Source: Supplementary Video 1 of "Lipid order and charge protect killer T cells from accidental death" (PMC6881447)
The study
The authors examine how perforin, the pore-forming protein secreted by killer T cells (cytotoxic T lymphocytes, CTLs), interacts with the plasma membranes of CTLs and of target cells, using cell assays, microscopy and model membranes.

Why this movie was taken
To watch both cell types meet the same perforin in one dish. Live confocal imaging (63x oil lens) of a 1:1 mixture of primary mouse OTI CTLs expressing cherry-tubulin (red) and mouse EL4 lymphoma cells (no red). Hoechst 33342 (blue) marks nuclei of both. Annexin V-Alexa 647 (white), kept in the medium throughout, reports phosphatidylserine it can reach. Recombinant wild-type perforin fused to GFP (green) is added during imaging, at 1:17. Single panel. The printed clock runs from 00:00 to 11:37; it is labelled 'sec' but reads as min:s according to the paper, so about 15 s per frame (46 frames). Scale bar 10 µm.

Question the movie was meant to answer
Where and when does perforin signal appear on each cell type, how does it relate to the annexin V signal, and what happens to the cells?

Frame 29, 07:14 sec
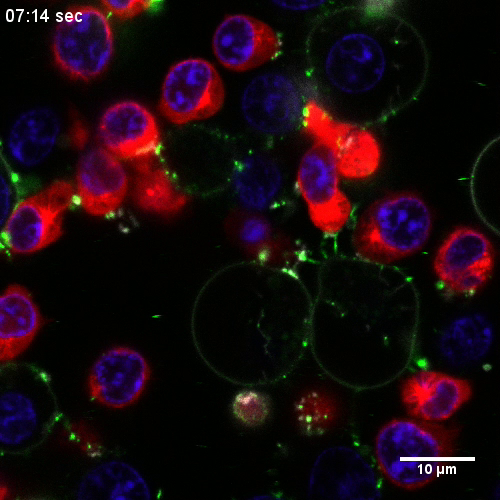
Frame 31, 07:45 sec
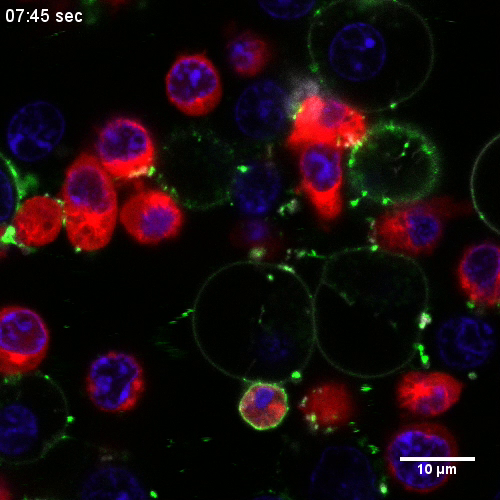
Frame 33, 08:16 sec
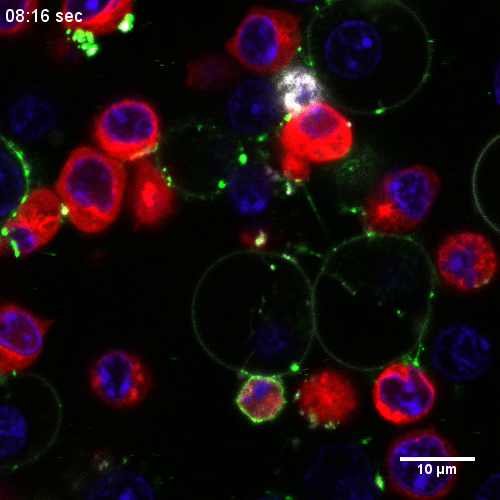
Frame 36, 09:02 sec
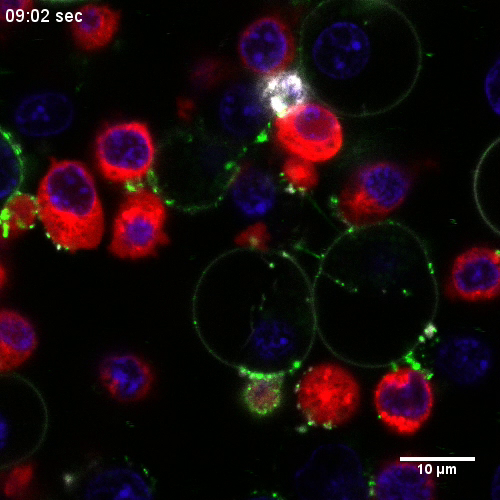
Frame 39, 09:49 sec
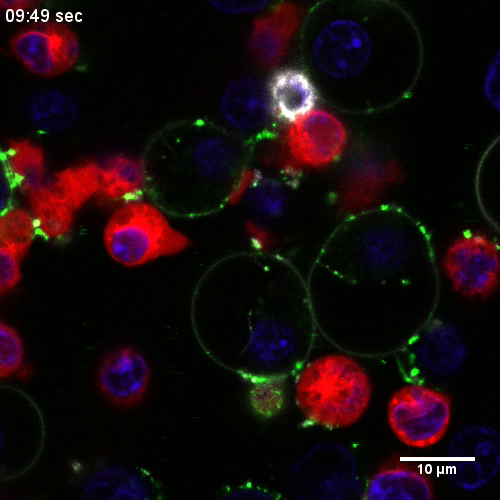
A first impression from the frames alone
A lasting internal arc of perforin puncta divides the ballooned EL4 cell. Seen: a row of perforin-GFP puncta crosses most of the cell. The faint nucleus lies on one side and the empty-looking space on the other, and the row keeps roughly the same course for over four minutes while the outer rim smooths and grows. A single bleb lifting off should leave only cortex, not perforin-bearing membrane, at its base. Inferred options: perforin or membrane is retained at a former cell edge under a new outer membrane; perforin has entered and bound internal membrane; or the plane grazes a deep fold of the surface. The first two would mean the balloon is not simply a uniformly swollen cell.

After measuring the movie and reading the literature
Swelling target cells keep perforin-coated strands inside
In three perforin-treated lymphoma cells, perforin-coated strands and dots appeared inside the cell as the outer membrane separated from the cell body, and in two of them they marked the old border for over four minutes.

What cannot be tested comes first. There is one optical plane and no membrane or actin marker, and I could not prove that any single dot travelled from the rim: 0 of 2 tracked dots.

The first reader saw perforin dots crossing a ballooned target cell and argued that a bleb should leave only cortex at its base. The dots are real. In frames 29-46 they lie where nucleus-bearing cytoplasm meets a lobe nearly as dark as medium. They are a beaded segment and two dots, not a continuous wall, and the gap is no brighter than cytoplasm until about frame 38. The row turns by about 39° but keeps its 6.4-7.0 µm length while the rim outline grows, so it follows the cell body rather than the expanding surface.

Its past is more telling. From frame 22 to 29, strands carrying perforin and annexin V touch the rim and point inward; later only interior dots remain. Of six EL4 cells with a smooth rim and clear lobe, three show this clearly, two weakly, and one, mostly out of view, not at all. A row lasting over four minutes occurs in two of six.

I favour retained surface membrane at about 65%: membrane held to the cell body at points while the rest separates. That matches the reader's first option. Several measurements pull the other way. In the top-right cell strand tips move inward relative to the nucleus instead of holding still, and the cell area hardly rises, so separation is partly the body drawing back. The left cell's growth is modest. Nuclei drift through focus, so folds or older invaginations coming into plane remain possible. In the right cell the annexin share inside falls late, which a simple shared membrane does not predict. Tubule shape, anchoring and any role for perforin in pinning are untested.

The paper prints the row: it can be seen in Fig. 7c at 9:49, but no text, legend or supplement passage I read describes it. Neither other movie can test it. The nearest paper I opened shows tubular invaginations at the base of growing blebs, beside remaining cortex (PMC13213987), which removes the premise of surprise. What is left is a new setting: perforin-marked strands in perforin-treated cells, with remnants lasting minutes in two cells of one movie.

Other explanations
(a) Optical grazing of deep surface folds, or pre-existing invaginations brought into plane as cells move in z: about 18%. For: one plane, z movement, left segment meets the rim at a slight kink, puncta origin unproven. Against: several radial strands at once in 3 cells; isolated dots 4-6 µm inside a sharp rim.
(b) Perforin and annexin entered and bound internal membranes: about 12%. For: faint green on granular cytoplasm, late fall of white/green inside to 0.23-0.26, D already internal at frame 23. Against: strands touch the rim first; no nuclear-envelope or general organelle labelling.
(c) Clear lobe is a giant endosome with its own perforin wall: about 3%. Against: discontinuous inner border, smooth continuous outer rim.
(d) Neighbouring cell or debris: about 1%. Against: the row moves with its own cell's cytoplasm border for over 4 min.
(e) Noise, compression or spliced frames: below 1%.

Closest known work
PMC13213987 (PNAS 2026; passages opened) is the nearest: sub-bleb invaginations. SAME: membrane-dye signal at the cytoplasm/bleb border appearing as blebs grow; CLEM shows narrow tubes continuous with the plasma membrane, beside residual cortex, sometimes fragmenting inward. This contradicts the reader's premise that only cortex remains at a bleb base. DIFFERENT: stimulated or migratory blebs, no pore former, loss on retraction. LEFT AS NEW: perforin- and annexin-bearing strands in perforin-treated cells, and a remnant lasting over 4 min without retraction (2 cells, one movie).
PMC6817528: could not be opened. PMC5939956: not opened. PMC3171411: opened by keyword; only a reference-list and supporting-file passage came back, nothing on blebs or swelling. Searches returned no paper showing perforin-bearing internal strands.

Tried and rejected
Tracking puncta back to the rim as proof of origin: not established in 0 of 2 puncta. 'Tips stay behind at a fixed distance from the nucleus' (my first draft): withdrawn, tips move inward. Continuous septum: rejected for frames 28-38. Counting elongated objects alone: support only, since rim thickness, debris and poor fits enter, including a failed top-right fit at frame 31. Unswollen EL4 as a negative control: not usable, their perforin signal is too weak to reveal strands. Video 2 ghost object as a repeat: rejected, origin not seen. Brightening of interior dots as proof of access to medium: not used, rim brightens too and focus changes.

